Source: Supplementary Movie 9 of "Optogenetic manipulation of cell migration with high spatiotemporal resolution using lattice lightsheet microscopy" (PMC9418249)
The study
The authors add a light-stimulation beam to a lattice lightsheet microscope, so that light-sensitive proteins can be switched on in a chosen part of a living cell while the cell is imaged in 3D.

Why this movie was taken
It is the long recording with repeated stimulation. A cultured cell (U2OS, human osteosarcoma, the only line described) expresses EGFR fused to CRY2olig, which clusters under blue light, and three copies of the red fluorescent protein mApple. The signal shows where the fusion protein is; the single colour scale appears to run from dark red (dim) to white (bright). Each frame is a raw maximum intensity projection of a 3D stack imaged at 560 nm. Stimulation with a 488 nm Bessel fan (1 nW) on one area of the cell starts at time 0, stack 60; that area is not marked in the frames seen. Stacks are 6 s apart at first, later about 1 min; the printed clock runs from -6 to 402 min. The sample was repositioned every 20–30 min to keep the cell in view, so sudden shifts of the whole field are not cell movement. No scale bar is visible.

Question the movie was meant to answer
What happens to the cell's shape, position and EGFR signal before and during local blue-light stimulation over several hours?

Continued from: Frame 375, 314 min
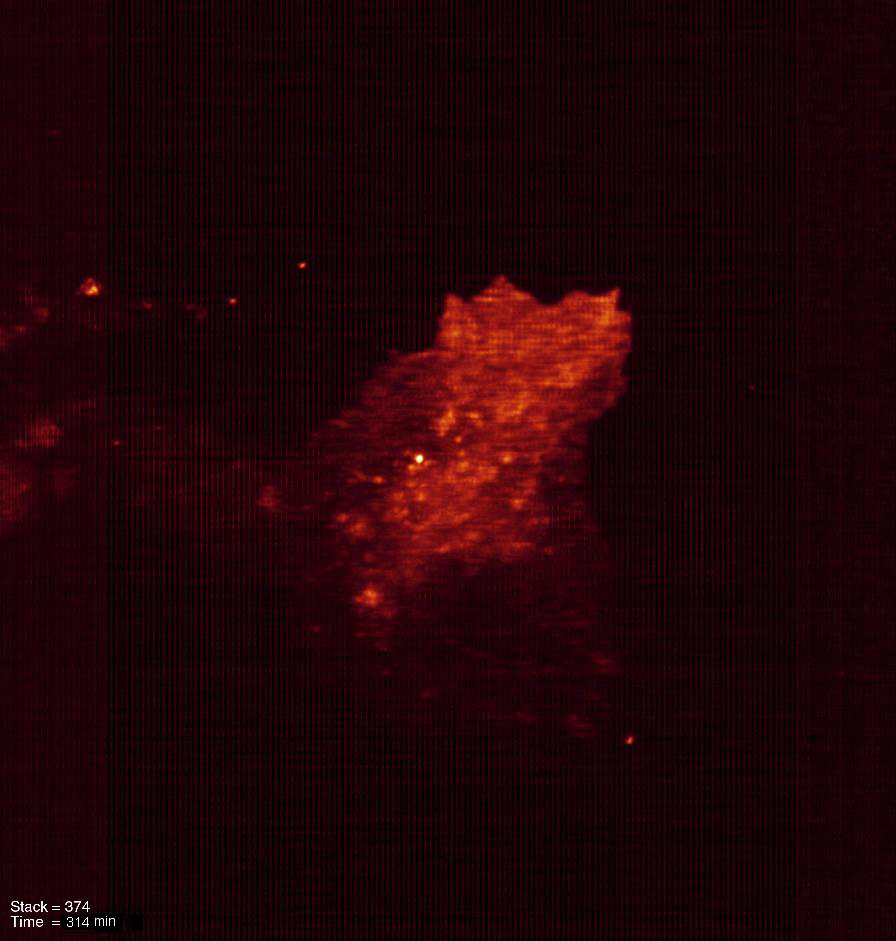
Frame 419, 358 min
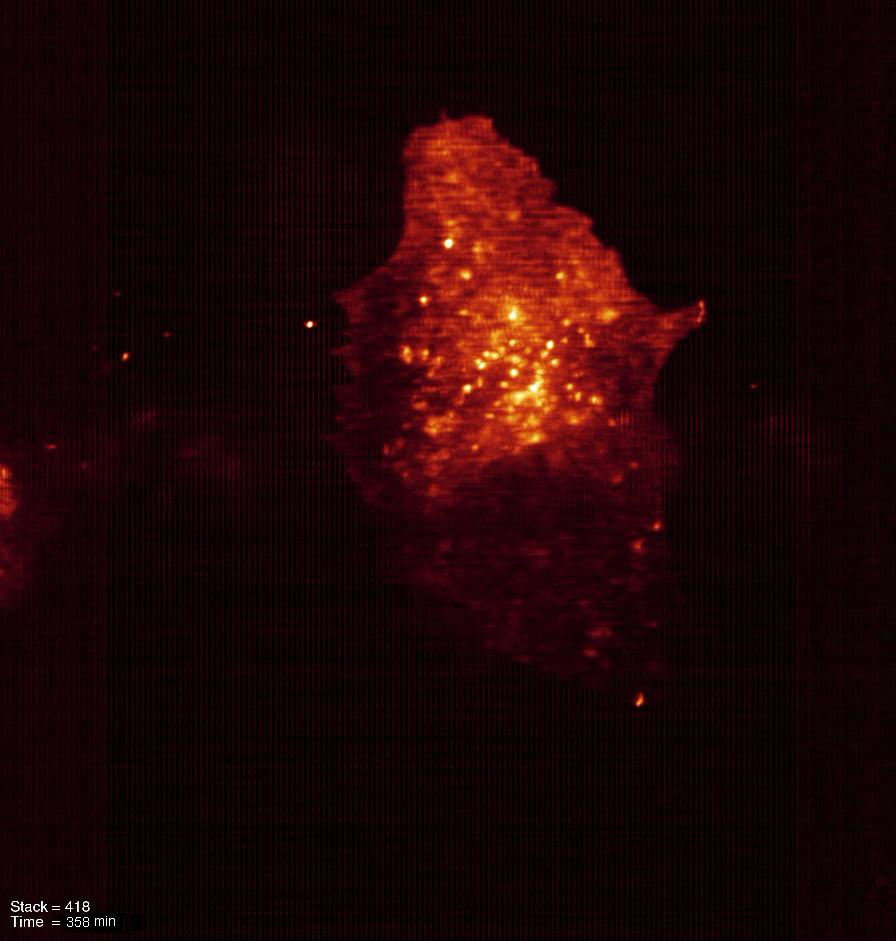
The cell resolves its two-lobed front and then moves its whole body. The lobe nearer the neighbour advances fast until 336 min, first as a narrow horn; the side lobe keeps spreading until 343 min, then collapses into a pointed arm. The deep bay between them fills from 343 min into one oblique edge, fitting branched-actin growth across the gap. The arm probably remains tethered by an adhesion, with folded membrane at its tip. The turn away from the neighbour that I described at 314 min therefore did not last, weakening contact repulsion as its cause. In the companion movie the beam spans the horn's base and the side lobe near 331 min, so it does not choose between them; by about 358 min it lies across the winning front, and the pointed arm is outside it.

The nucleus follows steadily, keeping up after the front slows, and the rear lets go last, mainly after 351 min. Rear contraction, after frontal traction, could drive this sequence.

EGFR-rich puncta multiply abruptly at 329 min, probably through restored focus. Later they gather ahead of the advancing nucleus by 351 min, then spread out, some far forward. Endosomes moving around a forward microtubule-organising region would fit; receptor activation remains unmeasured.

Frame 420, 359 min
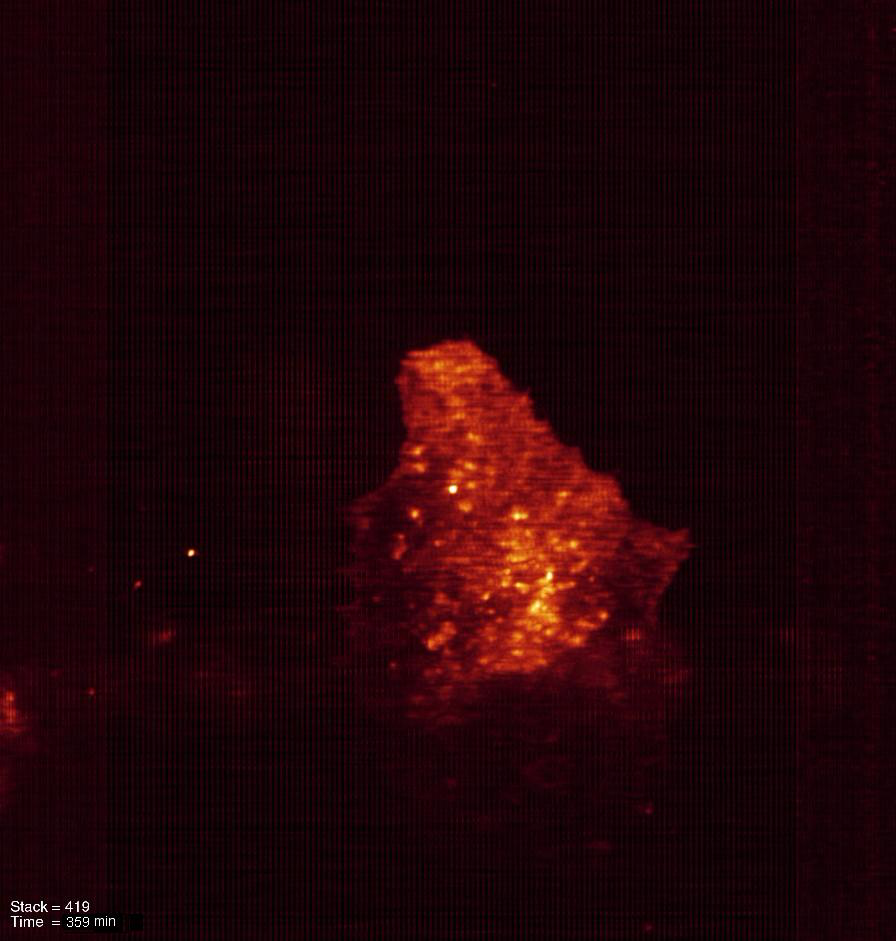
The cell holds its elongated, polarised shape and makes only a small adjustment at the side arm. The neighbour, most substrate specks, the leading tip and the bright spot at the rear shift nearly together, so the apparent jump backward is repositioning.

Within this minute the arm loses its thin neck and receptor-rich end, becoming a shorter, blunter wedge with a spike at its corner. Partial retraction with membrane unfolding and spreading around an adhesion that still holds would fit, and would support the earlier idea that its bright tip was folded membrane rather than captured receptor. The blunt front stays wide and gains no clear ground.

The EGFR-rich hub remains ahead of the nucleus, but many of its sharp puncta blur together, while some in the front rearrange, probably as moving endosomes. Changed focus or illumination likely explains the softening and the fainter rear, so neither declustering nor rear retraction follows. A fixed beam could now reach a different part of the cell.

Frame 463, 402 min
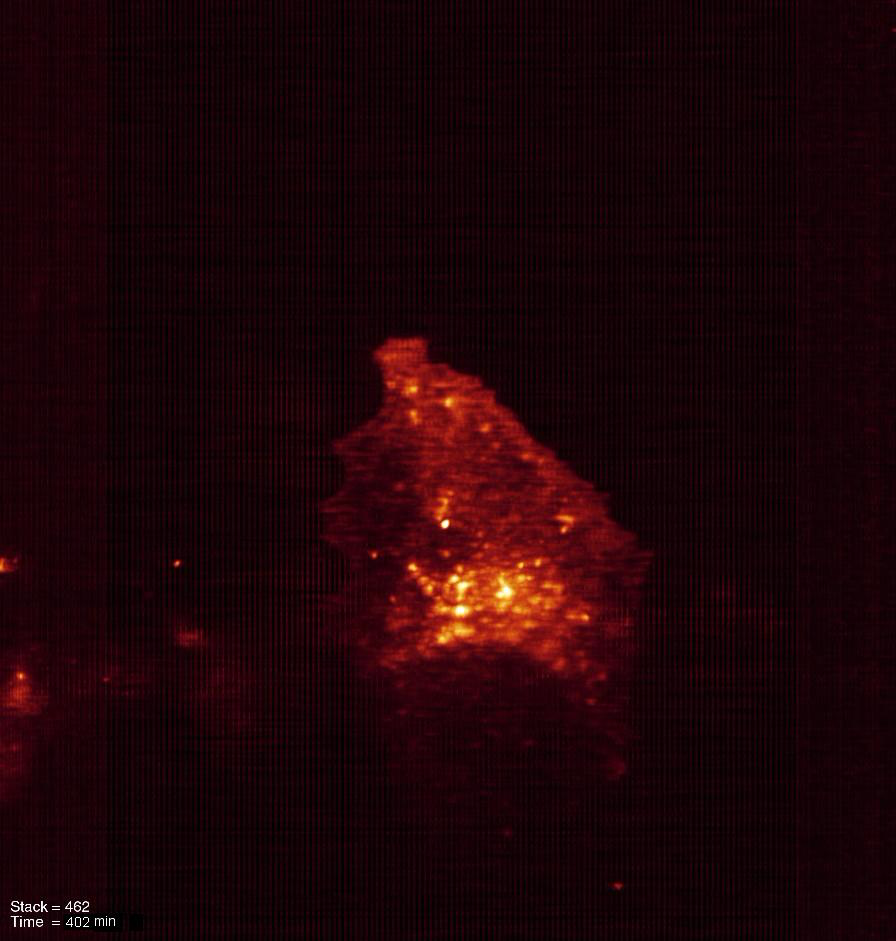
The cell stops gaining ground at its front and pulls its shape back in. Its leading tip holds roughly the same distance forward, but the broad front narrows, pointed by about 373 min and a small knob by 402 min. The side arm shrinks to a small wedge and folds into the oblique margin by about 373 min, so its tether was short-lived, and that margin recedes slightly. The neighbour-facing flank instead spreads steadily forward as a scalloped edge, which fits lamellipodial growth between adhesions as protrusion is redistributed. The bright rear spot moves forward mainly between about 371 and 387 min and then nearly stops, suggesting a last spell of rear contraction.

The EGFR-rich hub condenses by 388 min from a lengthwise streak into a band capping the nucleus, probably endosomes or Golgi gathering as the axis weakens. Scattered puncta near the tip at 395–402 min could be endosomes.

Over the whole recording, the cell polarises toward the stimulated arm and travels, with the beam re-aimed at its leading side. Unlit protrusions sometimes outgrow the lit edge, so light biases the cell at most. Light-driven steering is supported by the companion movie's beam positions but not proven, since this is one cell without an unstimulated control, and the beam is not shown for these last minutes.

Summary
In this U2OS cell, blue light should cluster EGFR-CRY2olig without EGF and could start signalling that drives actin protrusion; only the fusion protein's location is visible. Before the printed stimulation time (-6 to 0 min), the edges fluctuate but the cell goes nowhere. After time 0, EGFR signal rises in the lit arm within 2–6 min, the arm widens from 8–10 min, and by 24 min it is a broad protrusion while the opposite lobe halves. By 67 min front, nucleus and rear move together. A side protrusion outside the beam competes with the lit front from 86 min and leads by 174 min; the long tail holds until 152 min, then snaps in. A lateral margin, lit by about 200 min, takes over by 240 min and spreads into a fan by 272 min. That front splits into two lobes and resolves into one by 358 min as the body follows. By 402 min the front has narrowed and stopped gaining ground. Protrusion usually leads, the nucleus follows and the rear releases last, probably through actin growth, adhesion and contraction. Bright puncta, probably endosomes, gather mostly between nucleus and front.

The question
The movie answers this in large part, helped by companion movies of the same cell that mark the beam. The cell stays in place before stimulation, polarises toward the lit arm within 24 min, translocates by 67 min and turns repeatedly through 402 min. EGFR signal shifts into the lit arm, about threefold relative to the zone around the nucleus by 24 min. Between 41 and 358 min the margin under the beam stays about two to three times as bright as unlit margins, while a hub of puncta lies between nucleus and front. Light probably caused the first polarisation and may have caused the turn by 240 min, but it does not always set direction: the unlit side protrusion won between 86 and 174 min. Proof is lacking: this is one cell, the beam was re-aimed to follow the front, there is no unstimulated control, and one companion movie draws a beam from -4 min, which would cut the baseline to 2 min. The printed clock also seems to omit about 25 min by 358 min. Focus, membrane thickness, imaging depth, bleaching and a varying display stretch prevent brightness from measuring clustering or receptor amount.

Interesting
1. Receptor-rich puncta usually lie ahead of the nucleus and follow new axes, then cap it at 402 min. Golgi or recycling endosomes may orient with migration. The position is well supported, the identity is not; label Rab5, Rab11, Golgi and centrosome, and test whether disrupting microtubules disperses the hub.

2. Light and receptor enrichment can separate from leadership: the unlit side protrusion outgrows the lit, brighter old front (86–174 min), carrying about half its signal at 104 min. Signalling may spread from endosomes, since EGFR-VAV2-Rac1 signalling persists there in carcinoma cells given EGF (PMC11828472), or rear release may set the axis. Fairly sure of the separation, unsure of the cause; image a membrane volume marker with Grb2 recruitment and Rac reporters, and inhibit EGFR kinase.

3. Fronts compete in pairs, and the notch between them often fills (114–118, 343–358 min). Adhesions may act as anchors for bridging lamellipodia. Fairly sure of the pattern, speculative on the mechanism; image paxillin and actin, inhibit Arp2/3, and compare moved, fixed and absent beams.

